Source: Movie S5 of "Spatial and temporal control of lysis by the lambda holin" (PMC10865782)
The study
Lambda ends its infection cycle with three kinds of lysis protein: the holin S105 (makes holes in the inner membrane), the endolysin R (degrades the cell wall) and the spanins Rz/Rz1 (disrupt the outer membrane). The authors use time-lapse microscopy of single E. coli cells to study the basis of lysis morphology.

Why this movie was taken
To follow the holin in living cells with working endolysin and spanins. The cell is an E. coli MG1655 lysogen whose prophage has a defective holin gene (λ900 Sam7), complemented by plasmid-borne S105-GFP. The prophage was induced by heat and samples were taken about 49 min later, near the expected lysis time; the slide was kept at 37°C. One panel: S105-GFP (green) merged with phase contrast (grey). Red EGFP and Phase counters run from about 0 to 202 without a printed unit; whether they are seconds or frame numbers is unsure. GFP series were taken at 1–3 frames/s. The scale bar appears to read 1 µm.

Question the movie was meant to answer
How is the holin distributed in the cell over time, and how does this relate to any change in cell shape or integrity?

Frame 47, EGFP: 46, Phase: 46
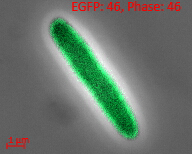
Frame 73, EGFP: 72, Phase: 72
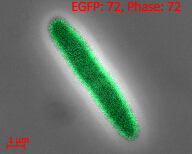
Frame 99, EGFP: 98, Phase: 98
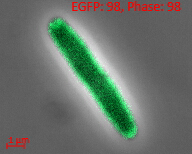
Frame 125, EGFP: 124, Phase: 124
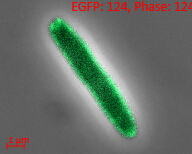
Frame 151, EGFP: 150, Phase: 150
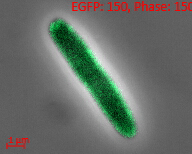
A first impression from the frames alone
S105-GFP caps appear at the poles while the cell contracts, one pole before the other. The rod shortens by about 3-4% and narrows by about 7%, while S105-GFP goes from weakest to strongest at the poles. One pole starts near frame 86 and the other near frame 93, and the phase-dark cytoplasm draws back slightly beneath both caps. The coincidence suggests that partial leakage through S105 lowers turgor, so inner membrane slackens and folds away from the polar wall. On this reading the caps are a mechanical sign of holin action rather than rafts. Holin recruitment to curved or cardiolipin-rich polar membrane is the main alternative. The stagger between poles suggests that each retracts independently.

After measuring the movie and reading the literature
Cell shrinks as phage holin caps form
In 2 of 2 recorded cells carrying a fluorescent phage holin, bright polar caps grew while the cell shrank and darkened, and in the one cell that suddenly re-swelled the caps vanished, so the published holin "rafts" may partly be inner membrane gathering as water leaves, a cause not yet tested.

What would decide this is absent: no neutral inner-membrane marker, no turgor readout, and only two holin-GFP cells on film. What follows is a link seen in 2 of 2 cells, with its cause untested.

In Movie S5, S105-GFP lies evenly round the cell until about 110 s before it bursts. Separating the merged picture shows the rod contracting: width falls 6.7% and length 3.5%, an estimated 16% of volume, and the cytoplasm darkens in phase as it would on losing water. Over the same seconds both poles, until then dimmer than the middle, become nearly twice as bright as it. Narrowing starts near frame 80, the top cap near 82-84 and the bottom cap near 88-90. The lead over the bottom cap is clear; over the top cap some intervals overlap. Nearby debris keeps its contrast, so focus is not the cause here. The first reader's observation holds, except that withdrawal of cytoplasm is seen weakly at one pole only.

In Movie S6 caps grow while the cell shrinks and darkens, vanish within 15 s as it swells and lightens, and return as it shrinks again. That is what retraction and refilling of slack membrane would give. The fit is not perfect. The top cap outlasts the first step of re-swelling and stays through the slow swelling before lysis, its link to width and phase darkness is weak, and S6 lacks a focus reference. In S5 the caps peak after the narrowest point and have not gone when volume has recovered.

The source paper shows the S5 cell in Fig 4B and calls the caps rafts. It reports flicker in 6 of 46 cells and plasmolysis-like bays in 33 of 46, supposing that rafts push the membrane in. I found no report there of contraction or of size change with flicker. Its mutant and antibody data favour real clustering: A52V makes no rafts, A52I makes stable ones without lysis, and untagged holin is clustered. None includes a neutral membrane protein.

The poles gain 7.5% of the GFP while the envelope loses about 10% of its area, which suits passive gathering but cannot prove it. Nor is S105 shown to cause the water loss: published loss of potential comes some 90 s later, and imaging stress remains possible. Movies without holin-GFP do not test the caps. Polar plasmolysis is known in E. coli; its link to holin rafts was not found in print, in a search that missed much of the osmotic-shock literature.

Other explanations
1. True holin rafts nucleate at poles and themselves bend the membrane (the paper's view; about 30%). For: A52V stays uniform while non-lytic A52I makes rafts in 235 of 260 cells, cup-shaped in z-stacks; immuno-STORM of untagged S105 gives about 2.7 rafts per cell. The S6 top cap persisting in late swelling also fits. Against: both caps fade on the fast S6 re-swelling. No neutral membrane protein was imaged, so these data do not exclude folds.
2. Small early rafts leak and cause shrinkage, while caps are rafts growing, without folding (about 15%). For: close timing, order against the top cap unsettled. Against: fast reversal in S6.
3. Focus or tilt (about 5%). Against: S5 debris contrast flat, both length and width fall and both poles brighten. For: S6 defocus near frames 15-20 and halo change at 30-33.
4. Outside trigger of water loss (light damage, drying): not excluded, about 15% as the trigger, and compatible with the folding account. Unaided S6 re-swelling argues against simple drying.

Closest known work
Nearest: PMC10865782 (opened, the source): same caps, flicker and plasmolysis-like bays. Left as new: the cell shrinks and darkens as caps form (2 of 2), and caps vanish on re-swelling (1 cell).
PMC8386018 (opened at passages): polar plasmolysis in E. coli envelope mutants by electron microscopy, explained by water loss; no phage, holin or dynamics. So polar plasmolysis itself is known.
PMC12162936 (abstract only, T4 holin: impermeable complexes to pores) and PMC8372035 (abstract only, turgor in beta-lactam lysis): related, no holin-linked shrinkage in the abstract.
The earlier S105-GFP paper (source ref 5) was not read; a guessed id, PMC3021014, is not in the open collection.

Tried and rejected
First length measure used too short a sampling line and gave nonsense, replaced in a check. Fixed pole windows in S6 lost the bottom pole, replaced by cell-tracked ones. S6 blue channel is not a phase copy. S7: a 3% area step at 23 s, then width 49.0 to 47.3 while length rises 336 to 341, then end swelling; lysis at about 40 s, too late to test onset. S9, no holin: length 424 to about 370, width 86 to 90, interior 23 to 31, with a phase-light polar bulge, so a phase-light polar structure does not need the holin. S1 clip has too few time points. My earlier claim that contraction plainly precedes both caps is withdrawn for the top cap. Seven literature searches and an eighth (37) found no holin-linked contraction, but also missed the standard E. coli osmotic-shock work, so the negative is weak.

